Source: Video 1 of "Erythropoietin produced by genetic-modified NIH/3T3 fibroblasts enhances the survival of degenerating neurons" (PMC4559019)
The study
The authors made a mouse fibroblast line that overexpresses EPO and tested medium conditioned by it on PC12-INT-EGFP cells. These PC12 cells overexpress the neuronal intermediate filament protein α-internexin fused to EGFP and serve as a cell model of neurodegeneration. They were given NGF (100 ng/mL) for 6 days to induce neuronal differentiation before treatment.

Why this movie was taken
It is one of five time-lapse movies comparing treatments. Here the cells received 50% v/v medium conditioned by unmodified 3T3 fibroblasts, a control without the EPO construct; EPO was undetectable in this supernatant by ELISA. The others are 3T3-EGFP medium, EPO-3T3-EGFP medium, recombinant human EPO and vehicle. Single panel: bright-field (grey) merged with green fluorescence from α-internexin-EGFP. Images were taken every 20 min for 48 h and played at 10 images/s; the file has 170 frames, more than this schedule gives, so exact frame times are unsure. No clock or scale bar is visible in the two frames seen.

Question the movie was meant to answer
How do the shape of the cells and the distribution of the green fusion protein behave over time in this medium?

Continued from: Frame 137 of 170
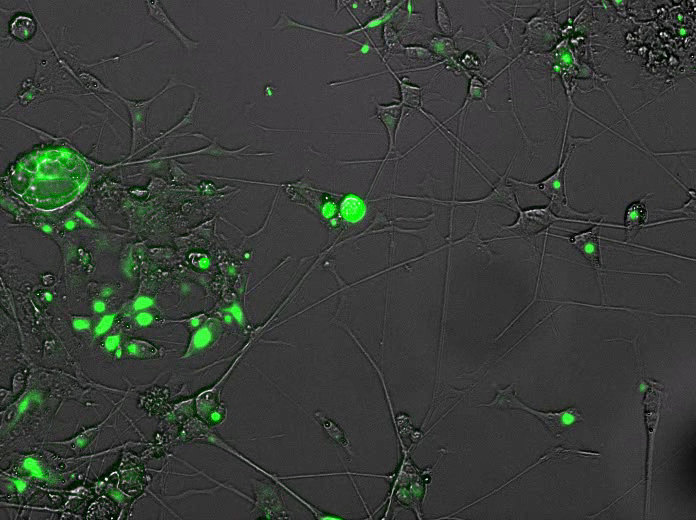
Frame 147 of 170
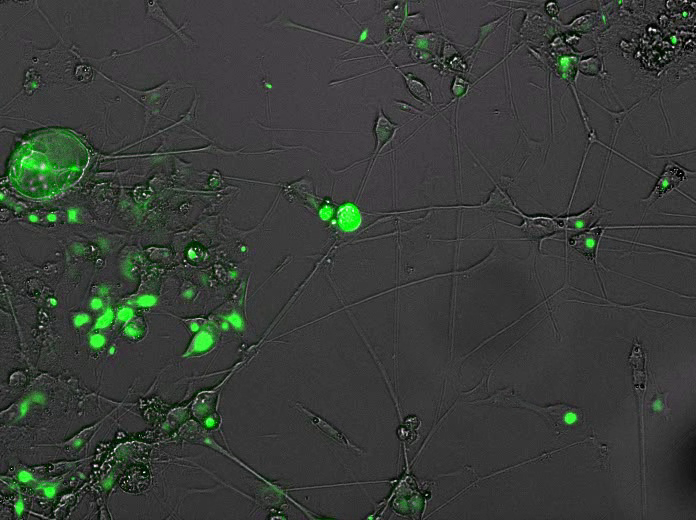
The large α-internexin-rich cell above the clump is reorganising around an expanding internal space. Its broad partitions thin and break up while a smooth, weakly labelled compartment widens toward its attached processes, and brighter filaments end gathered on the opposite side. This supports vacuole swelling or fusion pushing a deformable filament network aside. The body enlarges slightly and its outline stays smooth, so lysis is still not shown.

At the clump's lower edge, the spindle-shaped, vesicle-containing cell rounds early and pushes in among its neighbours. Its α-internexin becomes mottled but stays inside, while an adjacent deposit shifts sideways, probably carried by its host cell.

On the far network, one deposit-bearing cell moves quickly toward its partner and then slows, so their separation is reversible again. The nearby vacuolated cell stretches and crawls off with its inclusion. Farther down, a vacuolated spindle passes a faint labelled body without taking it, suggesting contact rather than uptake. The first migrating cell stays round.

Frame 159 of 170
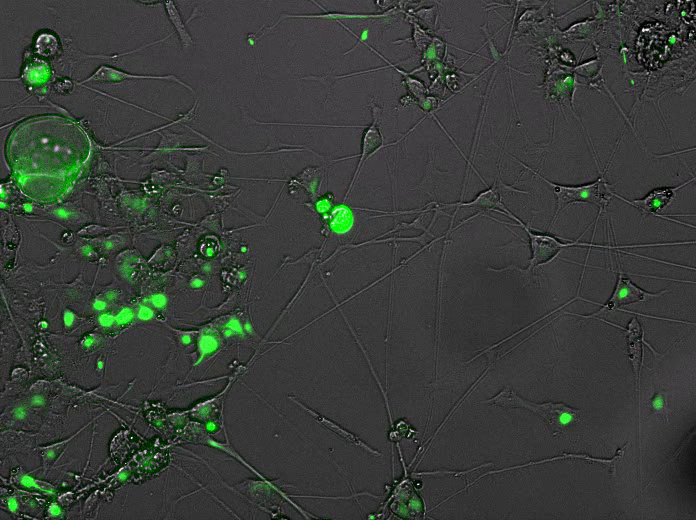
The large cell swells markedly. Its outline widens by about a quarter while its label becomes paler, as expected if water enters and spreads much the same amount of α-internexin over a larger body. Its broken partitions gather toward one pole and reform as a single curved septum between one wide, weakly labelled compartment and a smaller one. Vacuole swelling and fusion would explain this; its outline stays smooth, without lysis.

The two deposit-bearing cells on the far network separate again, but in sequence. One stretches into a spindle and crawls off quickly, then slows and spreads into a multipolar form; only later does its partner leave the other way. Each keeps a compact α-internexin deposit in its soma. Shortly before, the long neurite from a labelled cell at the far clump to the junction above them disappears, probably after release under tension. This may have altered their traction, though timing alone does not prove it.

The vesicle-containing cell at the clump's lower edge crawls out from its neighbours as its mottled label condenses into a compact spot, so its insertion was temporary. Above the large cell, a brightly labelled cell enters, extends a thin process to a vacuolated cell, then rounds beside it. The first migrating cell stays round.

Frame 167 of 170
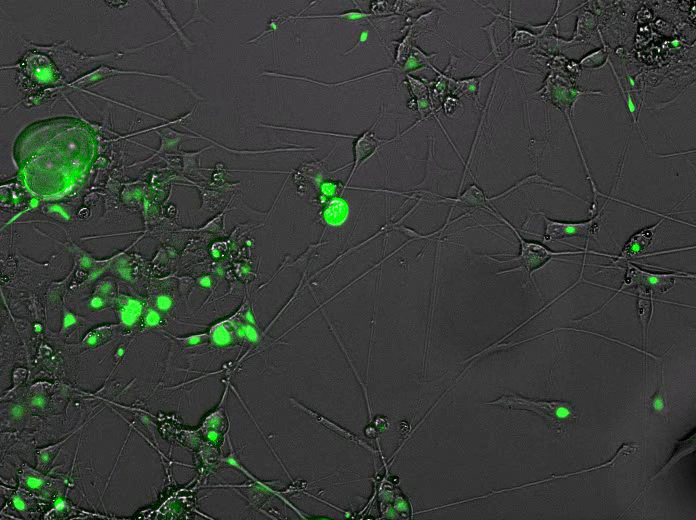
The teardrop-shaped α-internexin-rich cell at the clump's lower edge loses its polarity again. Its tail shortens steadily and vanishes into the soma as the body rounds and moves in against its neighbours, whose deposits also crowd together. Actomyosin contraction probably recovers the tail. Beside it, two deposits become one mass early and stay joined; an earlier merger here came apart, so overlap remains as likely as fusion.

In the large cell, the smaller compartment enlarges, pushing the filament septum toward the middle, with extra strands across it, while the body as a whole loses its round outline and shrinks by about a tenth across. Its swelling is therefore partly reversible, and redistribution of fluid between vacuoles and out of the cell is plausible, without lysis.

On the far network, one deposit-bearing cell moves quickly, then slows as a long process from the far clump appears to reach it. Its partner and the vacuolated cell converge, each keeping its own deposit. The vacuolated cell above the large cell leaves its labelled neighbour, which flattens, so that contact was temporary. The first migrating cell stays round: near the end, aggregates persist in a still-motile culture.

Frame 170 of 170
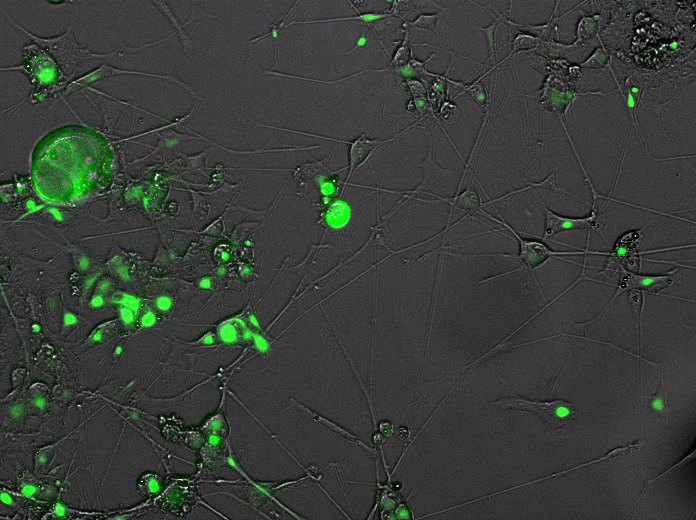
The large α-internexin-rich cell regains a round outline as its body shifts steadily away from its labelled neighbours and over the processes on its other side. Its single septum gives way to a more diffuse network around several round spaces, so the two-compartment layout was temporary. Vacuole remodelling with cortical tension probably explains this, and lysis is still not shown.

At the clump's lower edge, the joined deposit lengthens late into two lobes, one with a poorly labelled hollow. This favours overlapping or reshaping cells over lasting fusion. Beside it, one deposit draws in toward the main mass while another stretches outward. On the far network, the vacuolated cell draws up against its flattened partner, keeping its inclusion; both deposits stay separate.

The first migrating cell remains round and intact. In this EPO-undetectable medium, α-internexin therefore stays largely in compact deposits while cells and neurites keep remodelling; this control alone cannot show whether EPO changes that.

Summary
NGF-differentiated PC12 cells build neurites on microtubules and filaments and move by adhesion and, probably, actomyosin contraction; excess α-internexin-EGFP can collect in this machinery as dense deposits. Timing is uncertain, so each range spans frames scaled to 48 h and a strict 20 min per frame.

At the start, the fusion protein lay in compact somatic masses and a few long, filament-rich processes. By about 9–11 h (frame 33), the brightest neurite-bearing cell had moved its soma along its neurite and recovered its rear process. By 11–13 h (frame 39) it rounded up, and it stayed round and intact to the end. Clump-edge cells advanced, retracted and rejoined the clump, carrying their deposits. Vacuolated cells alternated between crawling and rounding. One lower-network cell contracted, lost its long neurite and probably died by about 20–24 h (frame 72). From about 22–26 h (frame 79), a large α-internexin-rich cell swelled and bulged, and its filaments became partitions between vacuole-like spaces; it was largest at 45–53 h (frame 159), then shrank slightly, without visible lysis. New and remodelled neurites persisted to the end.

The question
The movie answers this partly. Cell shape is dynamic: neurites extend, retract and detach, and cells switch between spindle, multipolar and round forms (frames 1, 51, 98, 129, 170). α-Internexin-EGFP mostly stays in compact somatic deposits that travel with their cells. Its long neurite pool in frame 1 is withdrawn by frame 39, yet labelled processes reappear elsewhere (frames 98 and 129), so the change is redistribution rather than simple clearance or spread. Brightly labelled area ends about 60% higher, but most of the rise lies around the large cell; elsewhere it is only about a tenth. Most deposits persist at frame 170, alongside a still-connected network. Persistence fits earlier work, in which untreated cells of this line kept their deposits unless GSK-3β was inhibited (PMC3428284). Cell traffic, overlap and uncertain timing prevent counts of survival or aggregation. Compact deposits are also present at the start and end of the other four movies, vehicle and EPO included, and their starting labelled areas differ more than threefold. One field per treatment therefore cannot show protection or harm.

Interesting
1. The large cell's filaments are displaced by enlarging round spaces while its outline survives (frames 79–170). Between frames 114 and 159 its projected area roughly doubles while its summed label stays roughly steady, as if the same protein were diluted by water. This could be vacuole swelling with a deformable filament network acting as a cage. Displacement and swelling are clear; vacuole identity is moderately sure. Dextran uptake, LAMP1 and membrane dyes, confocal imaging and V-ATPase inhibition would test it.

2. Dense α-internexin in processes is pulled back into somata within hours (frames 17–39, 98–110), and a labelled neurite tip recoils from the clump into a compact spot (frames 118–129). A reversing cell also leaves a small labelled body behind (frames 48–51). Some deposits may therefore be made by retraction, and some loose particles by shedding or tearing. Retraction is well supported; tearing is possible but not seen directly. Blebbistatin, laser severing, photoconvertible α-internexin and FRAP would test this and show whether deposits are solid.

3. Vacuolated, often inclusion-bearing cells repeatedly crawl, contact labelled cells and leave (frames 1–170). They could be a less differentiated PC12 state or scavengers, but uptake was never shown. Motility is clear, identity unknown. Lineage and neuronal markers, with mixed-colour co-culture and phagocytosis inhibitors, would distinguish these.

